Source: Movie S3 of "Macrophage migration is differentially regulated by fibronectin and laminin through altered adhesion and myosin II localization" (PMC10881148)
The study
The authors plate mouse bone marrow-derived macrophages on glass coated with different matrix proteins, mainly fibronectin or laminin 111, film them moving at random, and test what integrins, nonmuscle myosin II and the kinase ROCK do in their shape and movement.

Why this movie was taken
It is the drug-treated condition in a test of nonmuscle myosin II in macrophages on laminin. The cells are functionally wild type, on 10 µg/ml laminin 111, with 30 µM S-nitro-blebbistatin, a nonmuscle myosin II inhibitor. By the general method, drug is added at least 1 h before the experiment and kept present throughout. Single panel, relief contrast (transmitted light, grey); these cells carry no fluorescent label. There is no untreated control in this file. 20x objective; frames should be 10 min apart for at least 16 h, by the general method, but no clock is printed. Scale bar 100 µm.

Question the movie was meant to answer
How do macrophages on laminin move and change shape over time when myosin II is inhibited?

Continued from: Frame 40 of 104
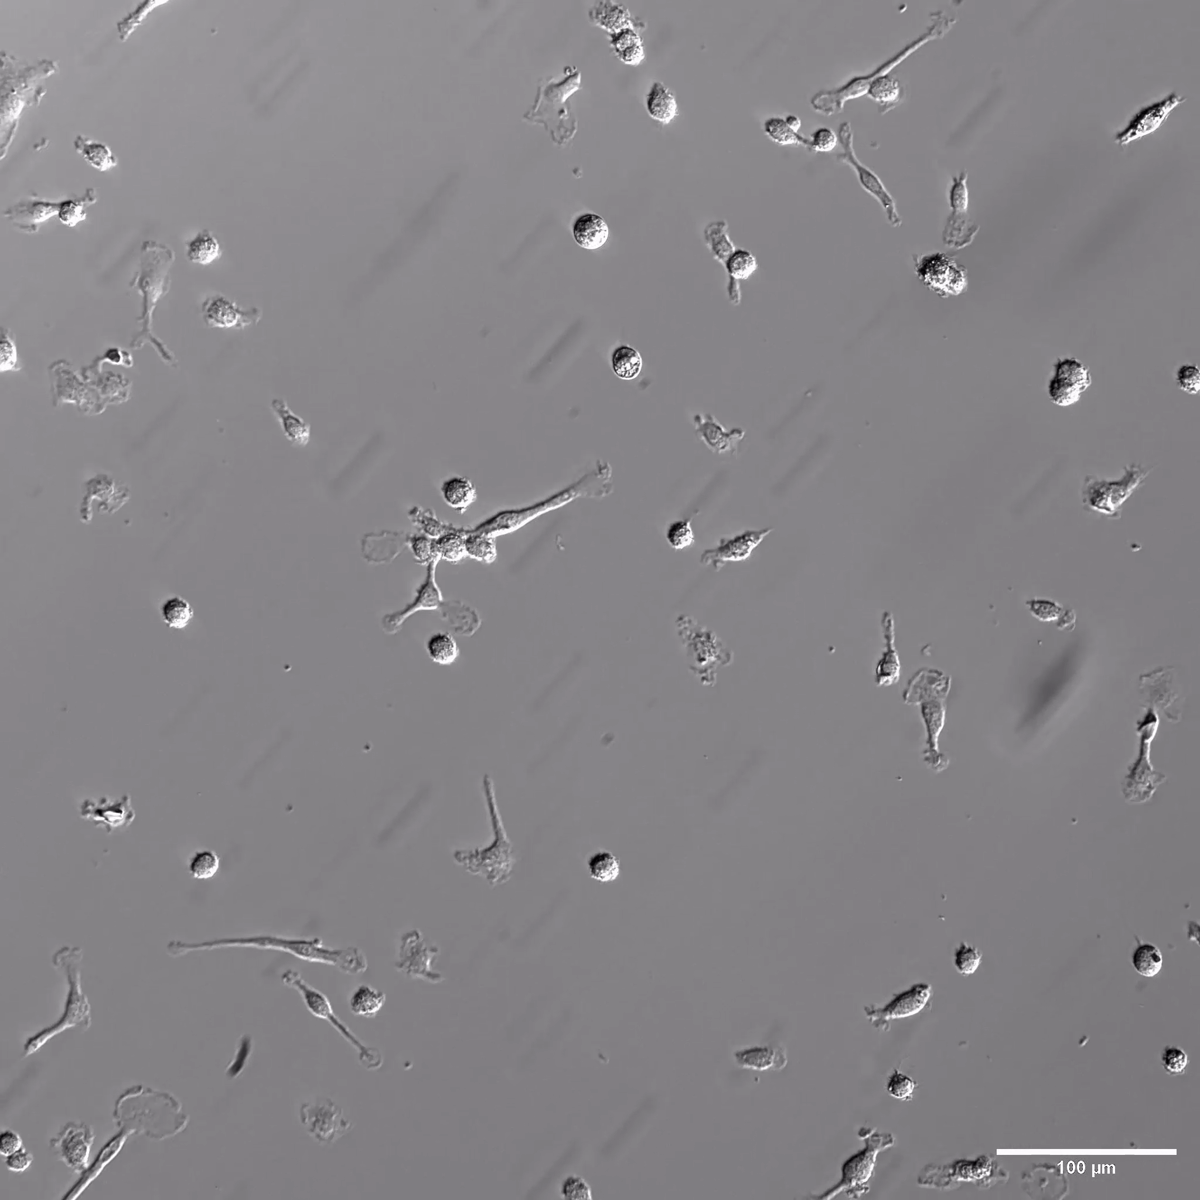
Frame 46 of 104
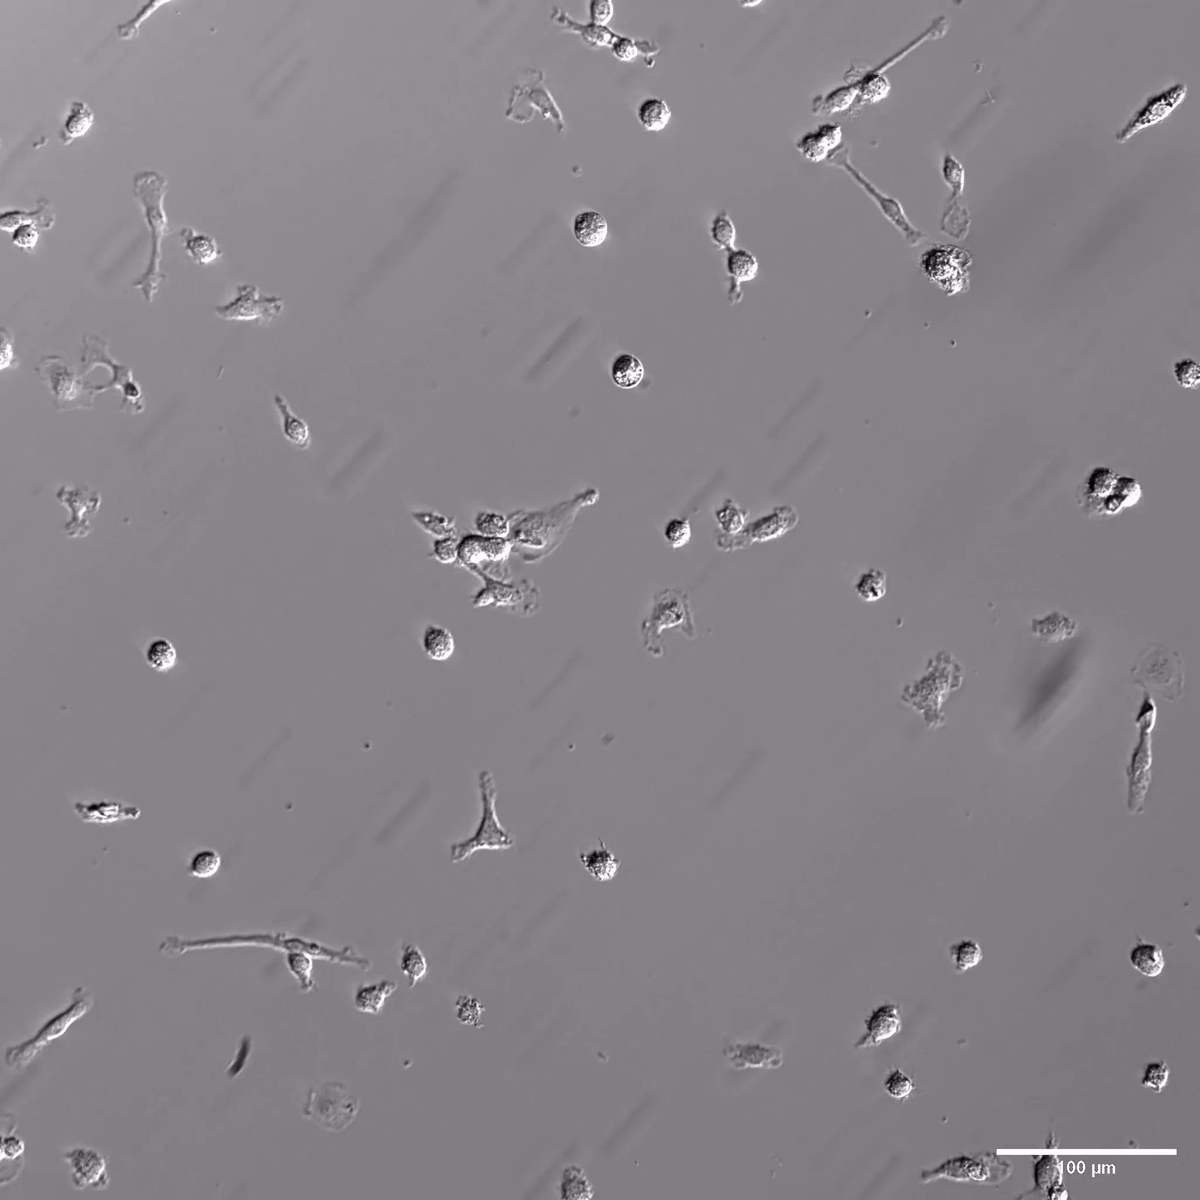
Myosin-inhibited macrophages are still crawling persistently, so protrusion and rear release can stay coupled for an hour. The tailed cell in the upper-left group, the one noted last time, advances its front and tail by another 35–40 µm at nearly constant length. Right of centre, a short ruffling cell travels about 45 µm until it meets a neighbour, showing that locomotion does not require an elongated body.

The arm from the central cluster behaves differently. It extends about 45 µm further, to roughly 120 µm, then gives back some length and loses over 40 µm more within the last 10 min, its body broadening behind the tip. Adhesion failure releasing membrane or cortical tension fits, with residual myosin possible.

At right, the rounded pair shifts about 60 µm in 40 min and comes to rest against a spread cell. That cell keeps a thin lamella beside them, so only its long process has been drawn in or hidden. Weakly attached cells could be dragged or drift, so the pair's shift is not clear crawling. Nearby, one upright spindle rounds up while its neighbour flattens into an irregular sheet, so neither shape is fixed by the drug.

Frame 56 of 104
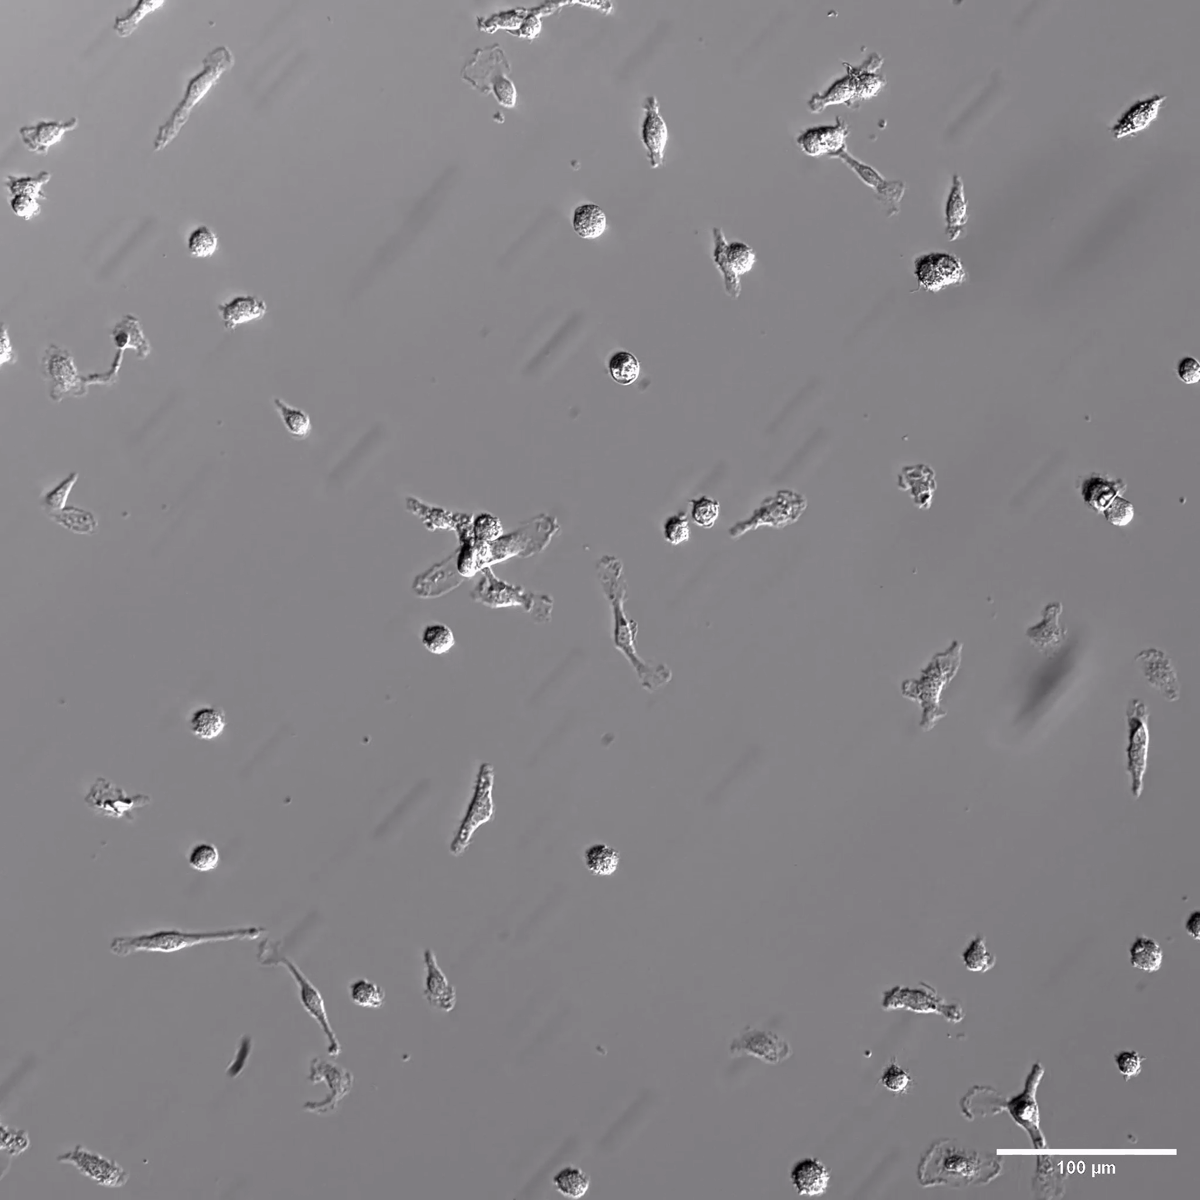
Macrophages can sustain coordinated crawling for well over an hour under the drug. The upper-left tailed cell moves both front and tail about 80 µm in roughly 90 min, staying near 70 µm long, so its rear release keeps pace with protrusion.

Elsewhere, advance and release separate in time. The horizontal lower-left spindle draws in its rear by nearly 40 µm over about 20 min, then holds that tail as its front gains about 15–20 µm. Its attached partner crawls off on a thin tail, then grows a lamella at the former tail end. Long-held arms also fail: the T-shaped cell drops its side arm within 20 min, and an upper-right cell withdraws a long process by about 40 µm, most of it within 10 min. Adhesion turnover, membrane tension or residual myosin remain possible.

Right of centre, a flat sheet becomes a 75 µm bipolar spindle within 20 min. One left-hand cell shifts about 45 µm while staying rounded; its still round neighbour argues against bulk flow, but weak-adhesion drift remains possible.

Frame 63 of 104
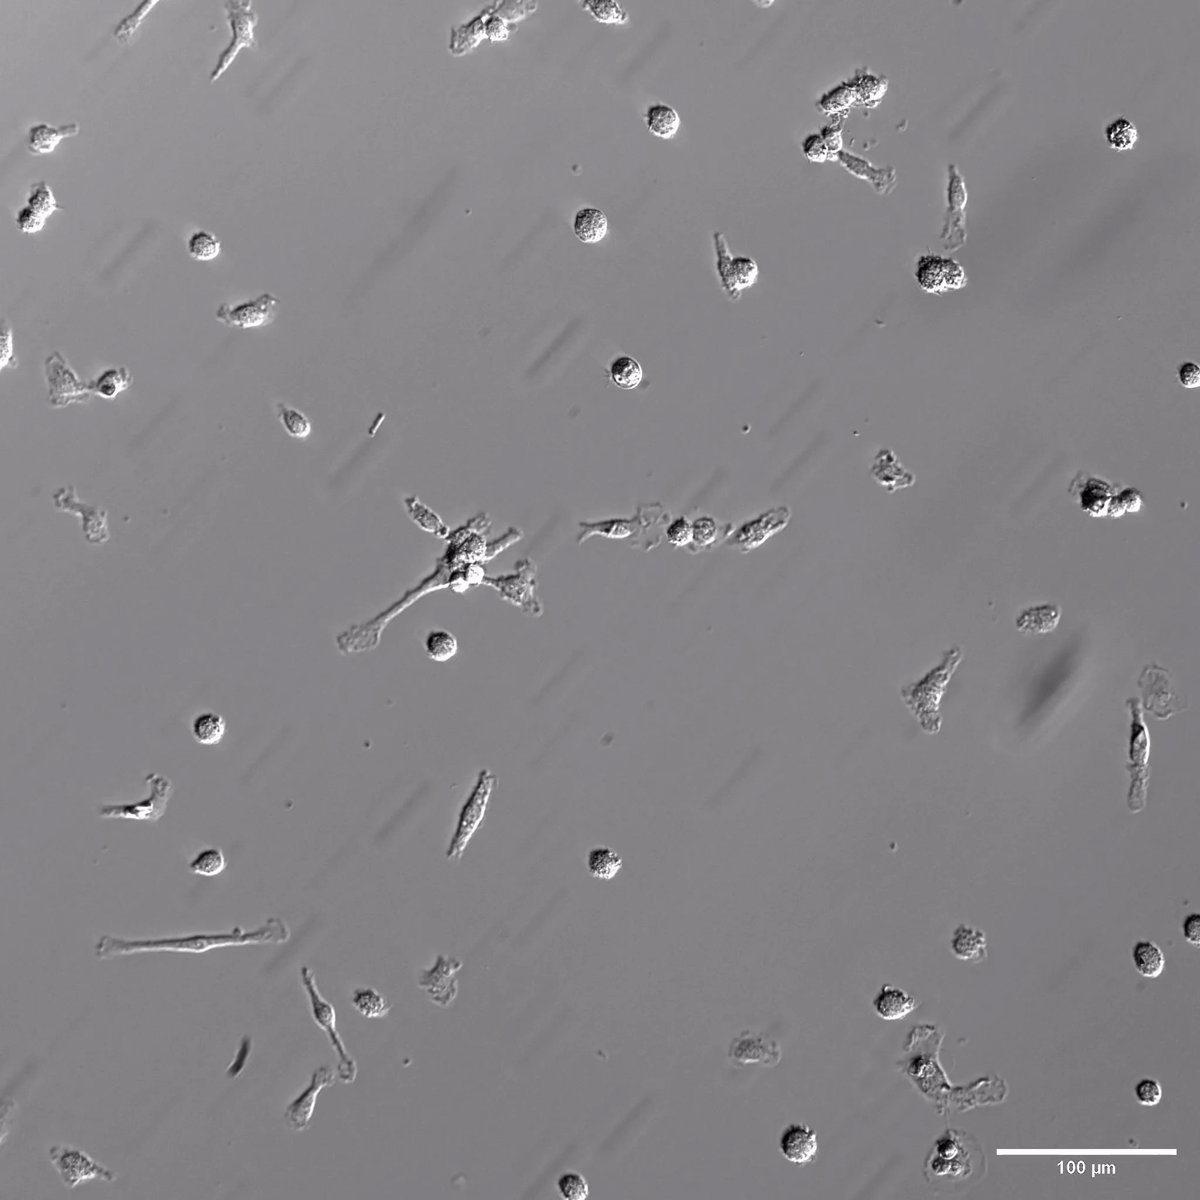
Macrophages under the drug can abandon one polarity axis and build another, so actin assembly can set up new fronts with little myosin II pulling. Right of the central cluster, the bipolar spindle recoils by about 35 µm at its lower end within 10 min, flattens into a ruffled sheet, then re-elongates sideways until its lamella meets a rounded pair.

Protrusion still outruns body movement elsewhere. The cluster's lower-left lamella advances about 50 µm while its base stays among the rounded cells and a long neck forms behind it. The horizontal lower-left spindle grows from about 85 to 105 µm, gaining at both ends. Its partner lets go and draws back about 20 µm. By contrast, the upper-left tailed cell keeps crawling out of the field, its tail following by about 50 µm.

At right, a smooth round cell from the gathered group gives two smaller bodies within about 20 min, possibly another division; two small round bodies also appear in the central cluster, where overlap makes their origin unclear. Two upper spindles round up within roughly 10–20 min. Many already round cells stay round and nearly still, probably weakly adherent or unhealthy.

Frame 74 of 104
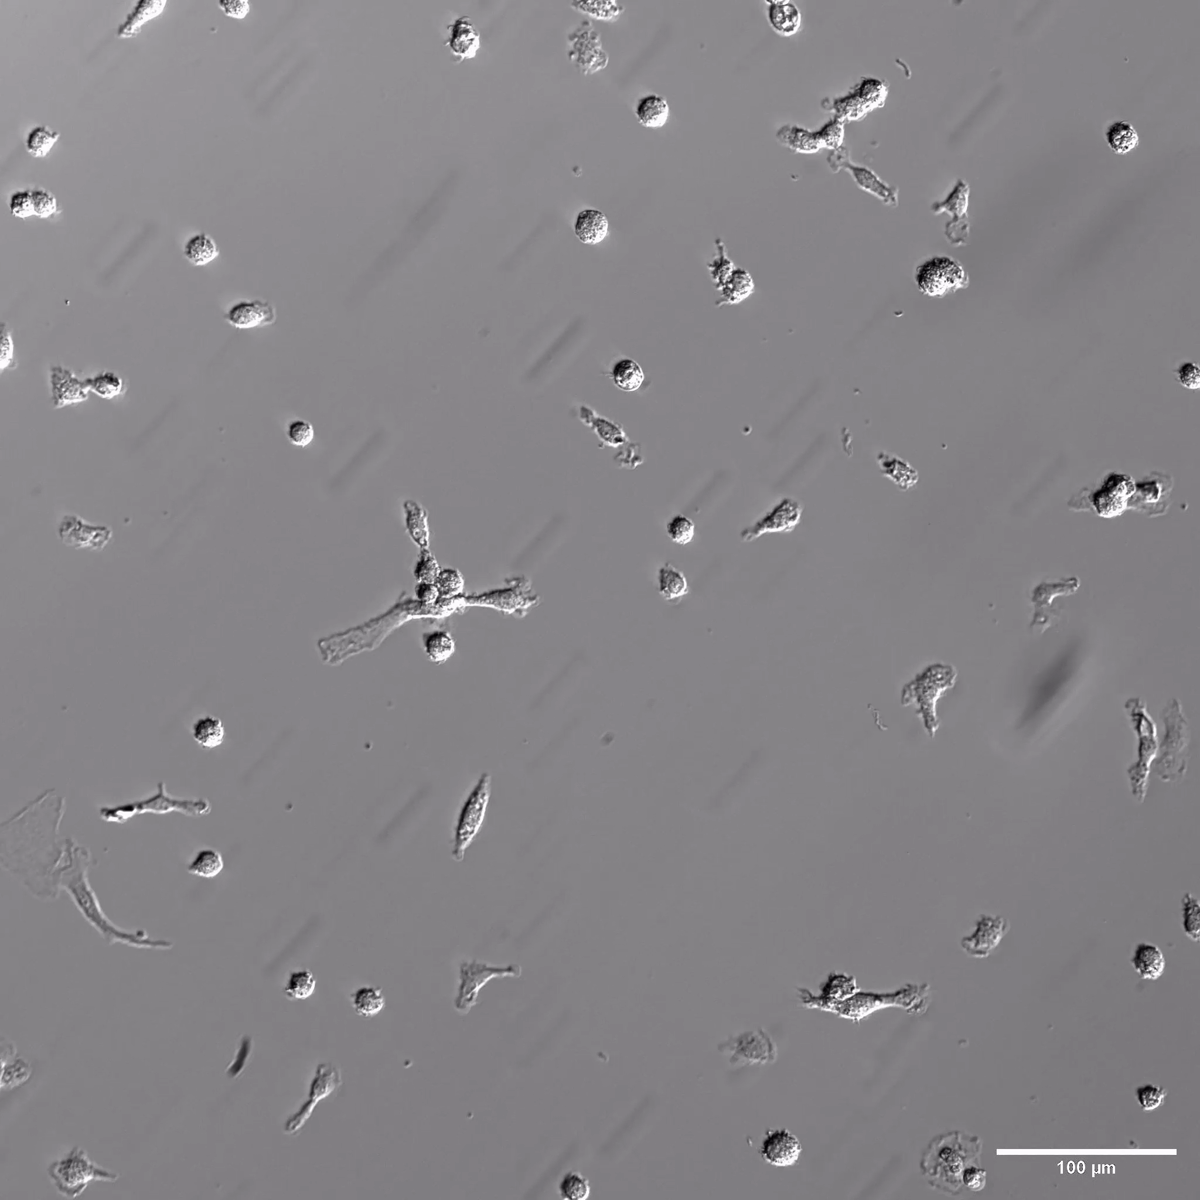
Myosin-inhibited macrophages can steer by moving the active front and still bring the rear along. The horizontal lower-left spindle, long anchored, turns one end sharply toward the upper left and broadens it, while its opposite tail draws in by about 65 µm over roughly 80 min. That steady release fits progressive adhesion turnover and membrane tension, with residual myosin possible. A very thin sheet beside the new front could be its lamella, another spread cell or a detached fragment.

Other cells remain prone to stretch and release. Near the scale bar, a cell carrying a round neighbour extends both ends to about 115 µm, then shortens to roughly 70 µm within 10 min. The spindle below the turning cell recoils from its lower neighbour within 20 min and remains round, so collapse is not always followed by quick respreading.

The bipolar cell right of the central cluster leaves its round neighbours, moving about 50 µm away, so that contact was temporary. The cluster's lower-left arm broadens with little tip advance.

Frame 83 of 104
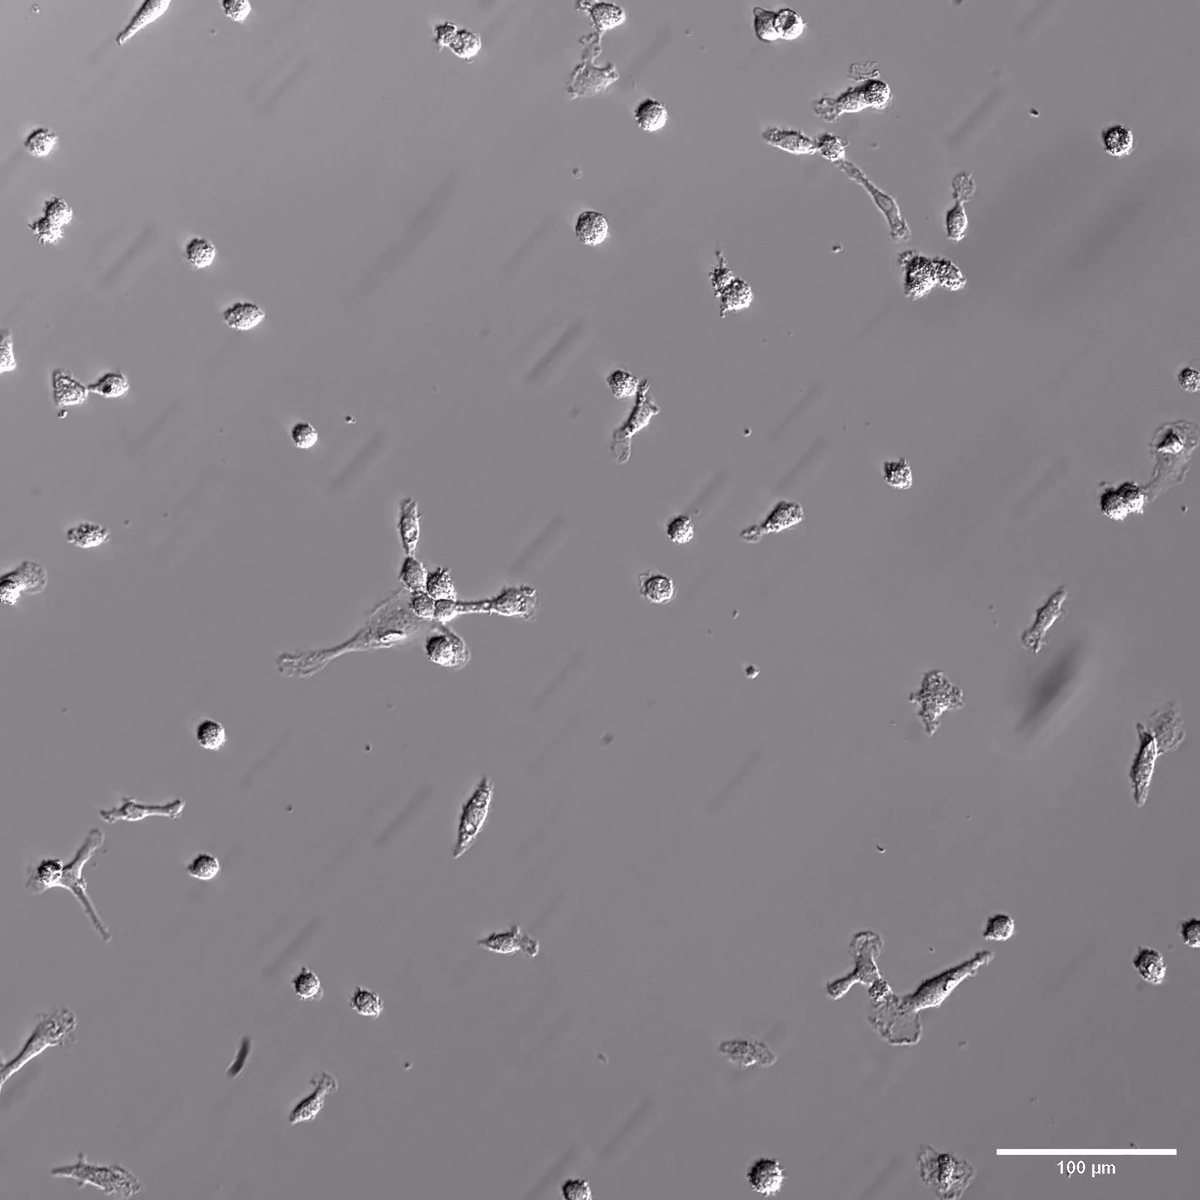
Macrophages in contact are pulling their shapes apart as separate fronts compete, so groups change as much as single cells under the drug. At the central cluster, the lower-left lamella gains only about 20 µm, but a broad body now fills the arm beside its base. Body advance is finally following an early protrusion, probably as rear adhesions loosen. The adjacent round cell puts out a thin lamella.

Near the scale bar, the cell and its round neighbour open within about 40 min into a 60 µm spindle, a flat sheet and a branched part. At least two cells are pushing fronts in different directions, though ownership of the sheet is unclear.

At lower left, the turning cell draws in its tail by about 30 µm, while the thin sheet beside it is replaced by a rounded body. That sheet was therefore probably a spread cell rather than a fragment. Another cell, beneath the upper-right trio, stretches by nearly 20 µm with its rear still held. Most isolated round cells hardly move.

